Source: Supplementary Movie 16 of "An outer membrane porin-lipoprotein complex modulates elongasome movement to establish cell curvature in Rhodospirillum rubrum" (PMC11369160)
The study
The authors ask how this naturally curved bacterium gets its shape. They combine gene deletions and mutations with fluorescence imaging of cell envelope proteins, including PapS, a lipoprotein of the outer membrane, and parts of the elongasome, the protein machinery that builds new cell wall during elongation.

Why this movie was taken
It is part of the time-lapse imaging of the elongasome. The text assigns this movie to cells with a wild-type background (strain SP160); companion movies film cells lacking papS. The cell produces RodZ, an inner-membrane elongasome protein, tagged with mNeonGreen (shown in cyan; brighter means more tagged RodZ). One cell is shown; the pale line appears to be its outline. Frames are 1 s apart, with the printed clock running from 0 to 19 s. The scale bar length is not given in the material available, and the exact microscope mode is unsure.

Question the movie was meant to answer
Where in the cell is the RodZ signal found, and does its position change over some seconds, and if so how?

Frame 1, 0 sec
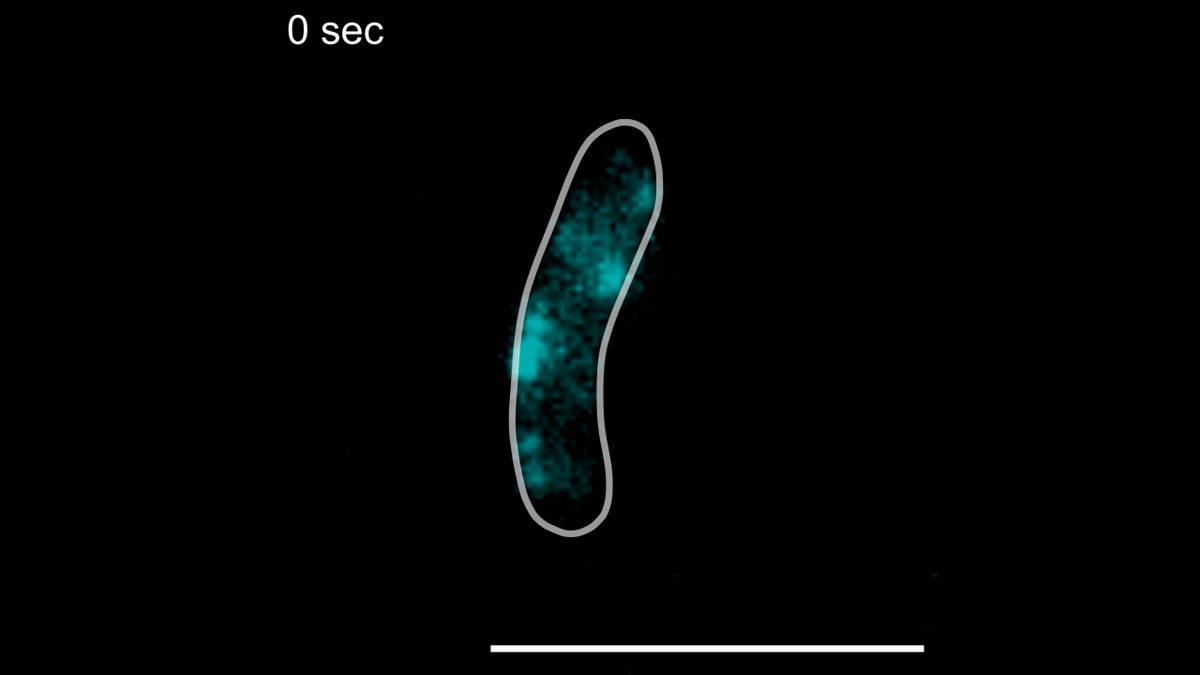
Rhodospirillum rubrum elongates by inserting new peptidoglycan along its side wall, and in well-studied rods this is the job of the elongasome. There, RodZ spans the inner membrane and links cytoplasmic MreB filaments to the wall-synthesis enzymes. Those complexes typically travel around the cell circumference, driven by synthesis itself, at tens of nanometres per second. A curved cell has a longer outer than inner side, so it can keep its bend only if wall growth or wall mechanics differ between the two. Filming RodZ-mNeonGreen every second in the wild-type background tests whether the elongasome favours one side, and whether it stays there or moves.

At the start, RodZ is unevenly clustered. The strongest cluster lies against the outer, convex wall near midcell, and weaker foci follow that same wall toward one pole. In the other half of the cell, RodZ also gathers at the opposite wall, on the flank of the inner curve, with a fainter patch nearer that pole. Dim signal between the clusters probably comes from dispersed RodZ or out-of-focus membrane, while both polar caps are nearly empty, as expected if elongation is confined to the side wall. One frame cannot distinguish stable outer-curve enrichment from clusters caught in passing.

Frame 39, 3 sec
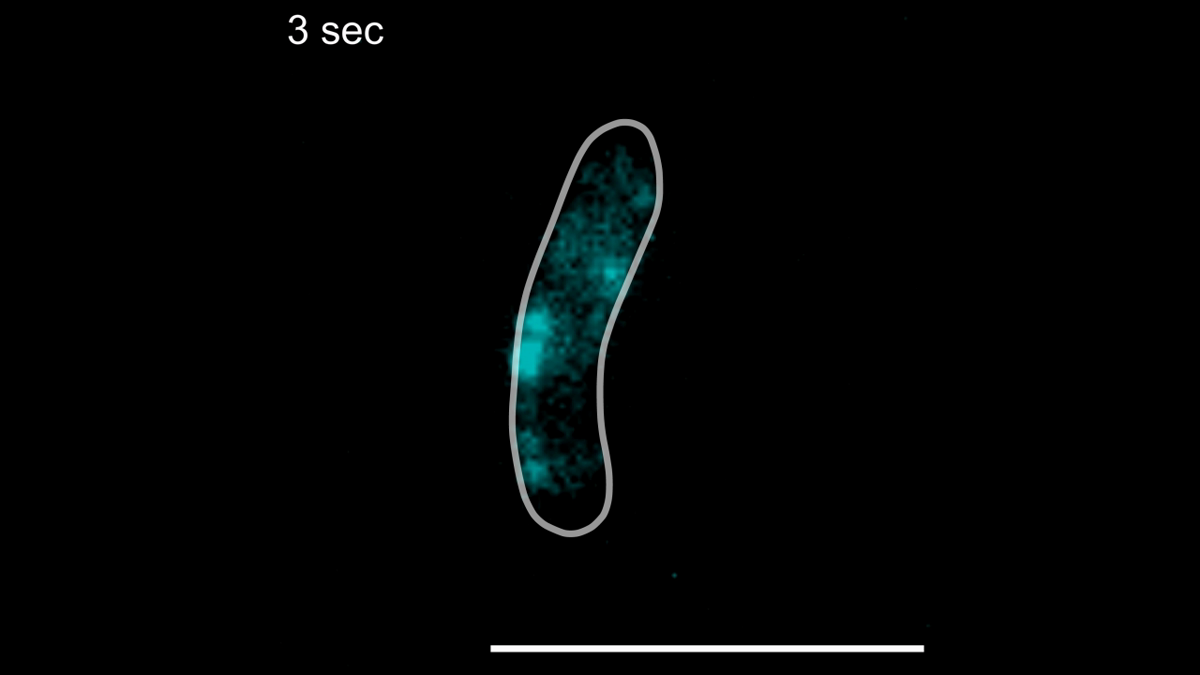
RodZ holds its place on the outer curve while the inner-flank accumulation weakens. The strong midcell cluster on the convex wall keeps its position for 3 s, its two lobes blending at 1 s and distinct again at 2 and 3 s, and the weaker foci nearer the pole on that wall also persist, with only flicker between them. The cluster beside the inner curve is compact for about a second, then becomes dimmer and more diffuse with little displacement along the wall. The fainter focus nearer the pole on that side stays too.

The fading could mean RodZ is leaving the inner-flank complex, or that the complex is travelling around the circumference and out of focus, since motion at a cell's edge runs mostly along the viewing axis. Bleaching cannot be excluded by comparison with the outer cluster, because its core saturates the display and moderate loss there would not show. The outer cluster's fixed place hints at a longer-lived assembly, but at tens of nanometres per second a typical elongasome would move only about 100 nm in 3 s, too little to call it immobile.

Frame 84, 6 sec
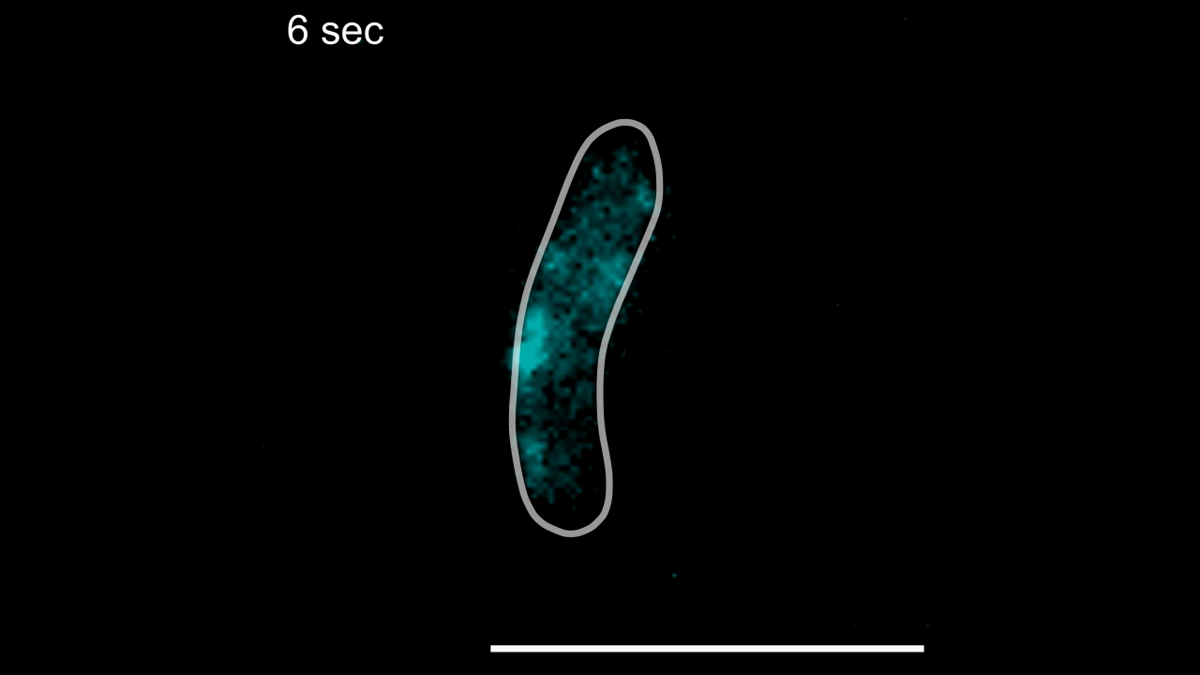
RodZ remains on the outer curve, and the two lobes of its midcell cluster stay at the limit of being told apart. They blend into one elongated patch at 5 s, as they did at 1 s, and are partly distinct again at 6 s. The patch as a whole does not travel along the wall. Small movements or exchange of RodZ among neighbouring complexes could do this, but so could slight changes in focus, noise, or saturation of the display filling the gap, so the blending is weak evidence for molecular rearrangement. The weaker foci nearer the pole on the same wall likewise blend and flicker without leaving.

On the inner flank, RodZ has spread into a broad, dim patch rather than disappearing, which favours dispersal over complete departure. Nearer the pole on that side, a small focus where the wall bulges outward keeps its place. Directly across from the inner-flank patch, a faint focus becomes visible at the outer wall at 4-5 s and persists at 6 s. It could be complexes arriving around the circumference or local assembly, but no RodZ is seen crossing between the sides. Six seconds of persistence is compatible with a longer-lived outer assembly, though slow circumferential motion remains possible.

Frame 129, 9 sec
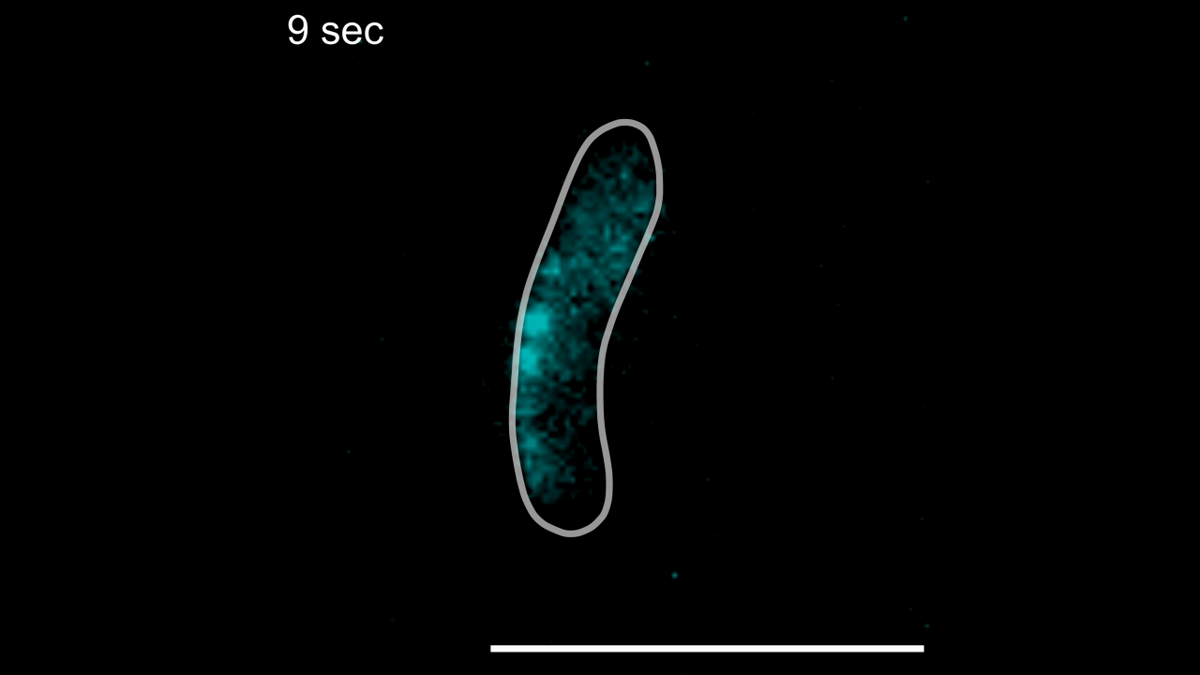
RodZ now persists mainly on the outer curve, and the midcell accumulation there looks like two neighbouring assemblies. Its lobes separate from 7 s and are clearly distinct at 8 and 9 s, with slightly more space between them than before. The lobe on the side of the RodZ-poor inner bend shrinks somewhat by 9 s while its neighbour stays compact, which could reflect RodZ loss, a focus change or bleaching. Weaker foci persist on both sides of the pair along the same wall; the one in the RodZ-rich half, first seen at 4-5 s, stays in place.

The inner-flank patch has dissolved into the diffuse signal by 7 s and does not re-form, suggesting a shorter-lived assembly or one that moved out of focus. The small focus nearer the pole on that side is still at its place, though weak at 9 s, so longer-lived RodZ sites are not exclusive to the outer curve. RodZ in E. coli circles at about 14 nm/s (PMC7719821) and MreB in B. subtilis at about 55 nm/s (PMC5467245), so 9 s would allow only some 0.1-0.5 micrometres of travel. That leaves slow circumferential motion, and exchange of RodZ within a stable zone, both possible.

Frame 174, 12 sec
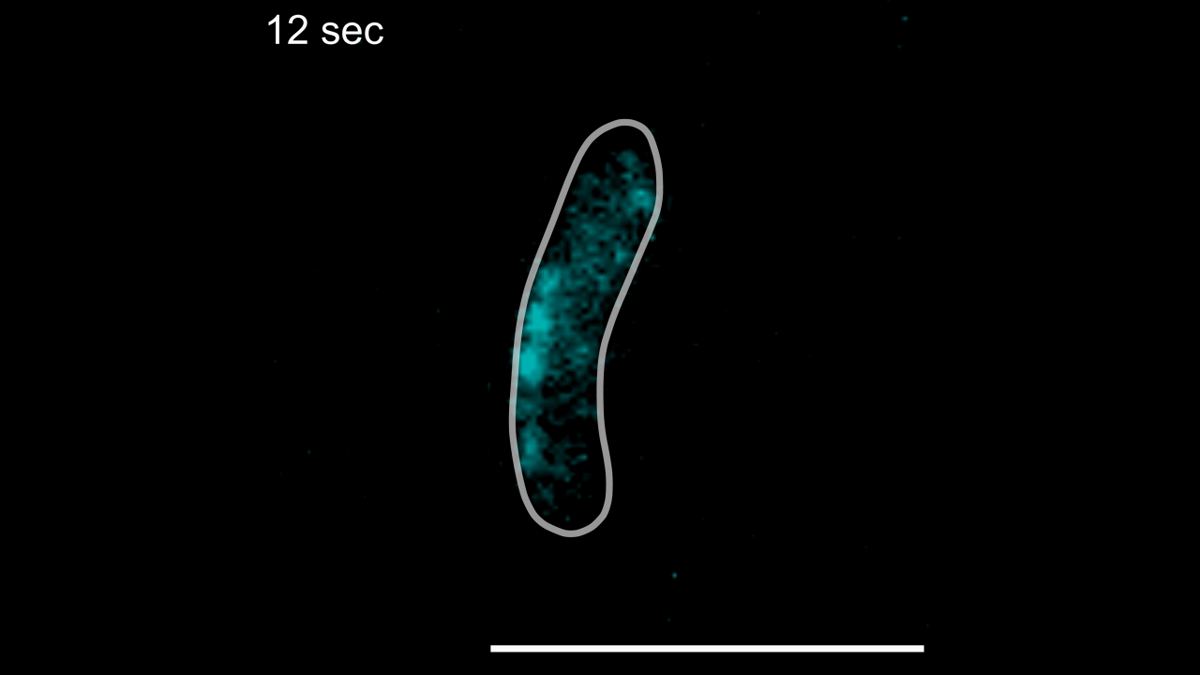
RodZ keeps its midcell hold on the outer curve, and the pair of assemblies there persists. The lobe that had shrunk at 9 s is strong again by 10 s and stays so through 12 s at nearly the same place, so its dip was not lasting loss. RodZ exchange or a brief focus change fits better. By 12 s, weaker foci on either side extend the pair into a discontinuous row along the convex wall. The flanking focus in the RodZ-rich half, at a fixed place through 10 s, lies about a sixth of a cell width closer to the pair at 12 s. That could be a short movement along the wall or a new focus beside a fading one; it is too brief to call directed travel.

RodZ is not exclusive to that side. At the opposite wall near the pole, where that wall bulges outward, the small focus present since the start brightens again and stands out at 12 s, still at the same place. Its persistence suggests a favoured site whose RodZ content fluctuates rather than a newly built complex. The inner bend itself stays mostly RodZ-poor, so RodZ sites last on outward-curving wall, while the cluster on the straighter inner flank dispersed.

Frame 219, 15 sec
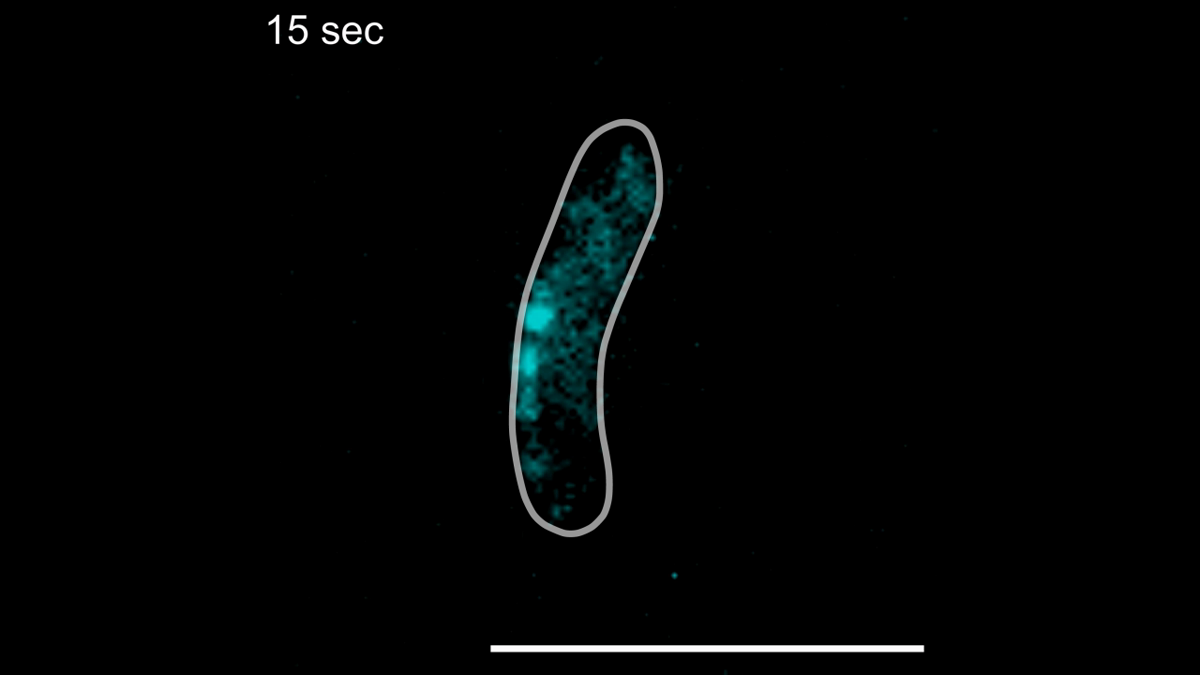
RodZ concentrates into the two midcell assemblies on the outer curve, while its weaker clusters along that wall loosen. The pair stands as compact foci by 13-14 s, and their centres are now nearly half a cell width apart, against just over a third in the first seconds. The gap has widened slowly, mostly because the rounder assembly lies slightly closer to the pole of the RodZ-rich half. This could be slow drift, or RodZ redistributing among complexes too close to resolve. By 15 s, the assembly that dipped at 9 s is narrower again, with a faint tail along the wall toward the RodZ-poor pole. The tail could be RodZ shed from the assembly or a separate weak cluster beside it; one frame cannot show sliding.

The flanking focus on the far side of the pair fades into diffuse signal by 14 s, and the weak foci nearer the RodZ-poor pole thin out by 15 s, so the row I saw at 12 s was short-lived. The focus at the opposite wall near the other pole is strongest at 14 s and weaker at 15 s, in the same place and without crossing the cell.

At published speeds of about 14-55 nm/s in other rods (PMC7719821, PMC5467245), 15 s would carry a complex only 0.2-0.8 micrometres, less than half the circumference of a cell about 1 micrometre wide. The pair's persistence is compatible with a retained outer-curve zone but does not rule out slow circling, and individual RodZ molecules may exchange through it.

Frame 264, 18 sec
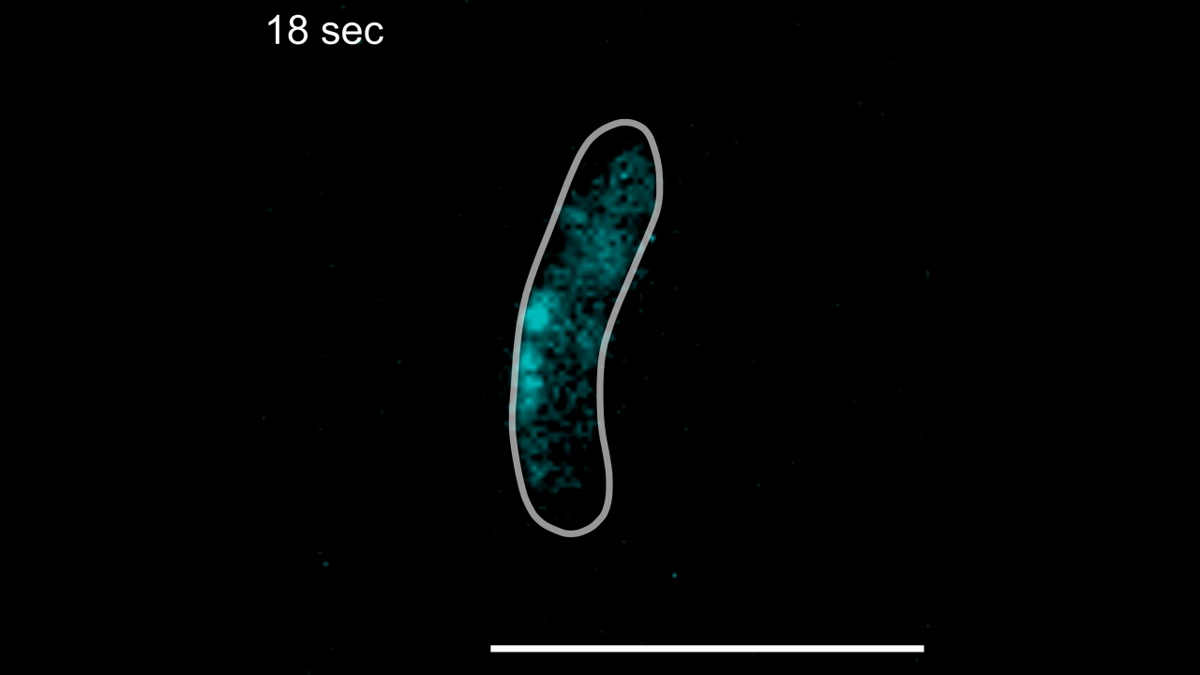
RodZ stays on the outer curve, but redistributes within that zone over a second or two. The rounder midcell assembly holds its position throughout, slightly softer at 18 s. The tail beside its partner condenses by 16 s into a third focus, separated by a dimmer gap, so a distinct neighbouring cluster now seems likelier than RodZ shed from the assembly. At 17 s this focus is strong while the partner between it and the round assembly weakens; by 18 s their signals form a beaded strip along the wall. RodZ could be passing between adjacent complexes, or each could be gaining and losing RodZ independently. The third focus may lie slightly closer to its partner at 18 s, but a single step is not directed travel.

Elsewhere RodZ thins out or becomes diffuse. The small focus at the opposite wall near the pole, visible until 15 s, has blurred into its surroundings by 16 s, and little remains of the weak foci on the outer wall nearer the other pole. A patch next to the inner bend is somewhat richer in RodZ from 16 to 18 s, and the inner flank carries a loose patch again at 16 s, so the concave side is not free of RodZ; arrival out of the unfocused membrane or local gathering could explain both. Over 18 s, the wild-type cell thus keeps an outer-curve RodZ zone with dynamic contents; the movie does not measure wall insertion there.

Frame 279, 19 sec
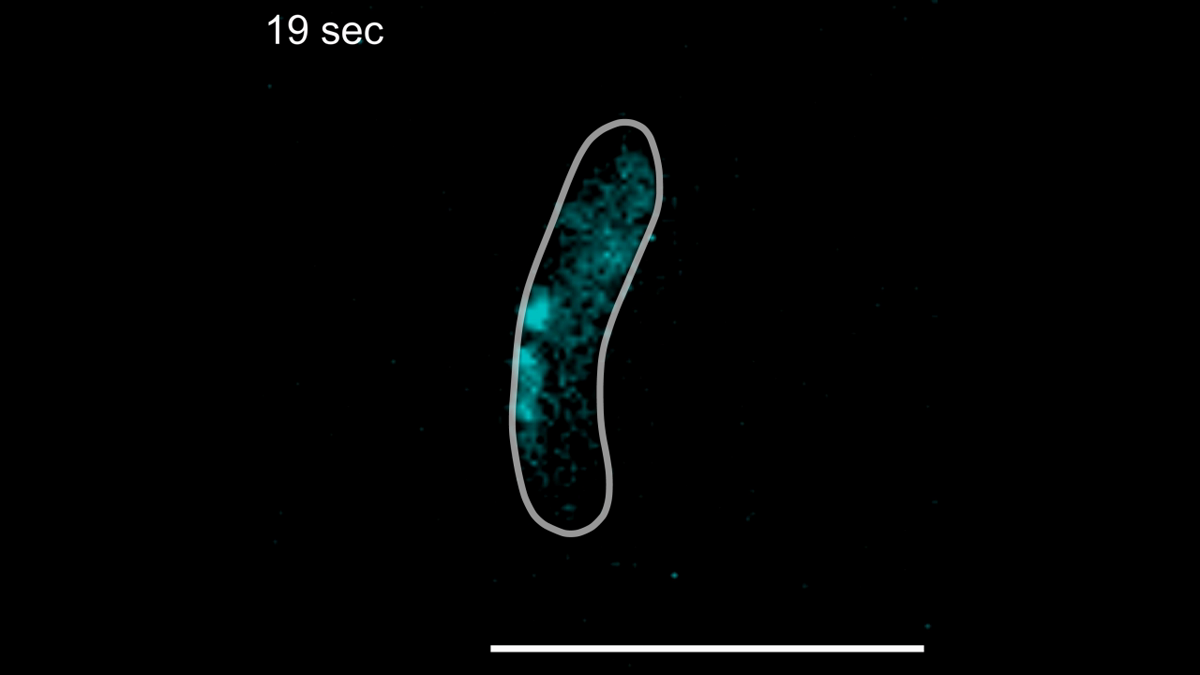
RodZ keeps its outer-curve zone to the end, with only local rearrangement. The round midcell assembly is compact again, at the place it has held since about 15 s and only about a tenth of a cell width from where it began. In the neighbouring strip, RodZ is now strongest at the two ends, joined by weaker signal. The end nearer the pole lies farther from its partner than the bead seen there at 18 s, so the slight approach I noted then was not directed travel. RodZ exchange among closely spaced, unresolved complexes fits better, though single-frame noise contributes.

Across the cell, RodZ forms a loose, grainy patch on the inner flank, near where the compact cluster lay at the start, and the inner bend is again poor in signal.

Over 19 s, this wild-type cell retains RodZ mainly along the convex wall, with only slow widening between the midcell assemblies and no visible crossing of the cell. That would suit an elongasome biased toward the longer side, possibly held by something in the envelope, but 19 s is too short to exclude slow circling. Whether PapS is involved requires the papS-deletion movies, and individual molecules may still turn over.

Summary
To elongate, rod-shaped bacteria insert peptidoglycan into the side wall; in well-studied rods, RodZ links cytoplasmic MreB to the enzymes that do this. A curved cell needs growth or wall mechanics to differ between its long and short sides. In this wild-type cell, RodZ gathered most strongly on the outer curve near midcell and stayed there from 0 to 19 s. Its assemblies rearranged within that zone: two lobes were barely resolved from 0 to 6 s, became distinct from 7 s, joined weaker foci in a row at 12 s, and drew apart from just over a third to about half a cell width by 15 s. By 19 s there was a round focus beside a longer strip. The compact inner-flank cluster present at 0 s spread by 6 s and left mostly diffuse signal; a focus nearer that pole stayed in one place until 15 s, then blurred. The inner bend was mostly RodZ-poor, apart from a weak patch at 16-18 s, and the polar caps stayed nearly empty. RodZ probably exchanges within a zone held by the envelope, although the movie shows neither exchange nor wall synthesis directly. The brightest clusters saturate the display and background specks brighten with time, so the display gain was probably raised and changes in total RodZ cannot be read.

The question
The movie answers this partly. RodZ location is clear for this cell: the strongest clusters lie on the outer curve near midcell in every second, with weaker signal elsewhere. Its zone does not visibly cross the cell or travel steadily along it; foci fade, reappear and shift by fractions of a cell width (6, 12, 15 and 19 s). The movie cannot show that RodZ molecules are immobile. Circumferential movement at the cell edge runs partly along the viewing axis, neighbouring complexes are unresolved, and at 14-55 nm/s in other rods (PMC7719821, PMC5467245) 19 s covers only about 0.3-1 micrometre, less than a full circuit. Companion movies help: in curved cells filmed for 30 minutes RodZ remains richer on the convex half, whereas in a nearly straight cell filmed for the same 19 s, presumably lacking papS, RodZ patches change place from one second to the next. That contrast suggests that PapS, or the curvature itself, stabilises the pattern, but this one wild-type cell cannot separate the two.

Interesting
First, RodZ favours the outer curve, whereas MreB in growing E. coli prefers inward-curving wall (PMC5876373) and in Helicobacter pylori negative Gaussian curvature (PMC7012605). The focus near one pole on the inner-curve side sits where that wall itself bulges outward, and it keeps its place from 0 to 15 s. RodZ may follow local outward curvature here, or an envelope mark that overrides the usual preference. Confidence is low to moderate; map RodZ against contour curvature in many cells, including artificially bent ones.

Second, outer-curve clusters fluctuate and slowly draw apart while the zone persists, suggesting turnover within a stable platform. Confidence is moderate for persistence, low for turnover, since saturation and noise also alter the apparent gaps. Photobleaching recovery, single-molecule tracking and fluorescent D-amino acid labelling could test exchange and link the zone to wall insertion.

Third, diffuse RodZ is richer in the half with the inner-flank cluster, while weak foci toward the other pole largely fade by 15-19 s. The halves may differ in growth or pole age, but tilt or focus could explain this. Confidence is low; three-dimensional imaging with pole-age tracking would test it.

